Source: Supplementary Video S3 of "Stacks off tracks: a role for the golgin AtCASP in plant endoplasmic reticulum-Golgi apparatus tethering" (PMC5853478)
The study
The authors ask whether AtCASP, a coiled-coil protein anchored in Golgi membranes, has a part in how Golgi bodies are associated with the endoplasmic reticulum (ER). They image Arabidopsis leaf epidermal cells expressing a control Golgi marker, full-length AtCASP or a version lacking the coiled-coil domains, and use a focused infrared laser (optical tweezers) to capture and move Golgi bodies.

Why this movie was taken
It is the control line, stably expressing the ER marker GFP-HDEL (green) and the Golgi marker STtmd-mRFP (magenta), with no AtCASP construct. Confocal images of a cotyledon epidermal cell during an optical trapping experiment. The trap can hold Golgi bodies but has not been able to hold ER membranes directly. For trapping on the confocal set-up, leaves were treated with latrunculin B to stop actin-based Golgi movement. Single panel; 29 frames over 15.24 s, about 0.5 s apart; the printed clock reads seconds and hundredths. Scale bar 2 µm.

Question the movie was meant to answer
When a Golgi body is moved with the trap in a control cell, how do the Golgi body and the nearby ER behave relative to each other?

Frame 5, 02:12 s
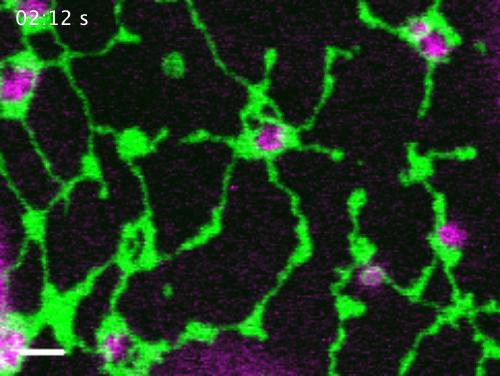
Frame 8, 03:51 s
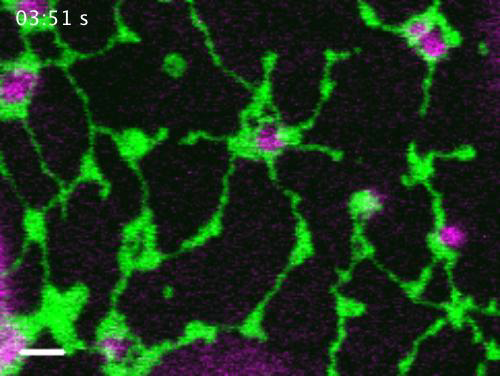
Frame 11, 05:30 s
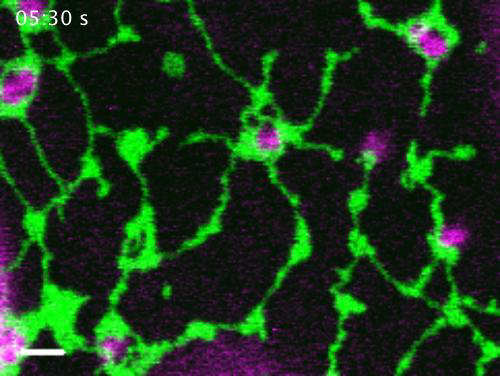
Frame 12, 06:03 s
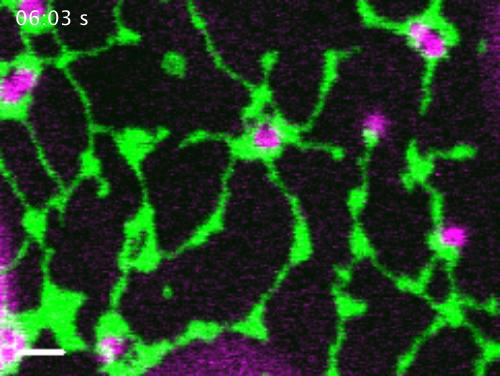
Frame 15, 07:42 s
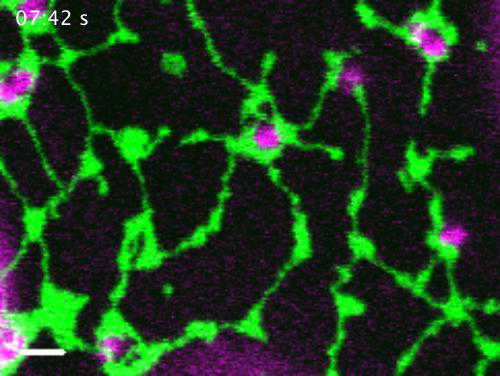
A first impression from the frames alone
The ER side of the tether seems to slide through the fused ER network instead of holding one fixed piece of membrane. Seen: after each ER encounter the previously towed tubule stays behind at a junction, while the stack moves on and draws the next tubule from the newly met ER. On the first strand it travels about 3 µm from the mid-strand patch to the tip, with no separate second tubule visible beside the strand, then extends that tip. Inference: once the towed ER has joined the strand, the tether's ER anchor may glide in the fluid, now continuous membrane, or the stack may hand over from one ER contact to another. Two parallel tubules zippered together below the resolution limit would look the same. A mobile anchor would explain how a Golgi body can travel along ER and still bear load when pulled off its end. The background asks about attachment but not about its mobility.

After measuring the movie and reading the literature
Dragged ER tubule joins strands; tether sliding unproven
As laser tweezers drag a Golgi body past other ER in one plant cell, the towed tubule becomes joined to that ER and more tubule is drawn out beyond it, but at only one of six meetings did the Golgi body clearly travel along a strand away from the point of joining, and the movie cannot show whether its grip slid.

The deciding test, following the ER membrane under the stack, cannot be run: nothing was photoconverted and exit sites are unlabelled. The movie therefore cannot say whether the tether's ER anchor slides.

What is seen is one Golgi body in one control cell meeting other ER six times. After each, the towed tubule looks joined to the met ER, although the upper tubule may simply be crossed. The striking case is strand 1: the stack runs 2.2 µm to the tip in two frame intervals, the old tubule stays at mid-strand, and a new one is drawn from the tip. That is one meeting of six. On strand 2 the old tubule joins near the tip and its junction afterwards moves down by 0.9-1.5 µm, so it is the junction, not clearly the stack, that slides. At the left patch the old tubule moves along with the stack, against the claim.

Was there a second tubule on strand 1? The reader saw none. Frame 8 has a gap between two limbs at the neck, the only such frame of 29 apart from frame 7, which is the stack's own ER ring. The limb sits just below the stack and may be part of its ER. Dips at the mid-strand patch, which I first counted in favour, are no larger than in an untouched patch, and neck brightness reaches similar values before contact, in frames 2-3. The question stays open.

Strand 2 favours true merging: above the junction GFP is 1.16 times the mean of its arms (median, 11 frames), nearer one tubule than two. An untouched junction ranges from 0.34 to 1.78, so this is weak. Fusion is inferred.

The ER around the stack is centred in frames 4-5 and trailing in 9-14, but centred again in 25-26, so no lasting exchange is shown. In frames 21-22 hardly any GFP touches the stack.

Tubules fusing on contact and junctions sliding are known and explain the images without a moving anchor. Gliding and handover remain possible; stacks do capture and release exit sites. A similar passage appears in S5, a ΔCC cell, 1 of 4 other movies.

The source paper shows stills and an overlaid track; its other trapping figures do not address this. The nearest paper opened, a commentary, already says that trapped stacks drag ER and make new contacts. What is left is a detailed example, limited to this stack.

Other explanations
1. ER anchor gliding in continuous membrane. For: strand 1, 2.2 µm over two frame intervals with the old tubule left behind. Against: 1 of 6 meetings only; at the left patch the old tubule moved with the stack; a possible second limb in frame 8. About 20%.
2. Handover to another ER contact. For: GFP goes from centred to trailing; stacks capture and release exit sites. Against: centred GFP partly returns in frames 25-26; the reported rate is about one capture per 30-40 s, without a trap. About 12%.
3. Two tubules lying together unfused. For: explains a moving junction; ratio 1.53 in frame 18. Against: 10 of 11 later ratios below 1.4. The wide null means it cannot be excluded. About 10%.
4. Overlap in projection. Plausible at the upper tubule; poor at strands 1 and 2, where tubules bend at lasting junctions. About 3%.

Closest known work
Nearest opened: PMC5853868, a commentary stating that trapped stacks 'drag ER tubules and can establish new contact sites at other ER locations', citing Sparkes 2009. Left as new: only the description of where the old tubule stays, its junction moving on strand 2, and the stack's 2.2 µm run on strand 1.
PMC11494354 (opened): ER tubules fuse on contact, junctions slide under tension, loops close. Differs: COS7, no trap, estimated mobility 0.03 µm/s, slower than here.
PMC7322076 (opened): Arabidopsis stacks capture and release exit sites, cytoskeleton-independent. Differs: no towing.
PMC4809892 (opened): review; trapped Golgi remodel the ER, which can be anchored in places.
PMC3866526 (not opened): homotypic ER fusion in plants. Sparkes 2009 itself was not found in the open collection and not read.

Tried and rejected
Withdrawn after a null test: gaps at the mid-strand patch as proof of a second limb; an untouched patch gives equal dips. Withdrawn: neck doubling in frame 8 as proof, since untouched frames 2-3 reach 1.5. Withdrawn: lasting loss of the ER ring, since frames 25-26 are centred again. Narrowed: contact 'throughout', because of frames 21-22. The two-limb test does detect real cases: a visible ER ring is positive in nearly all frames, and the strand-2 region turns positive when the junction enters it. Straight-window integration was replaced by path-following; one intended control line missed the tubule. Frame 17 junction position is unreliable.

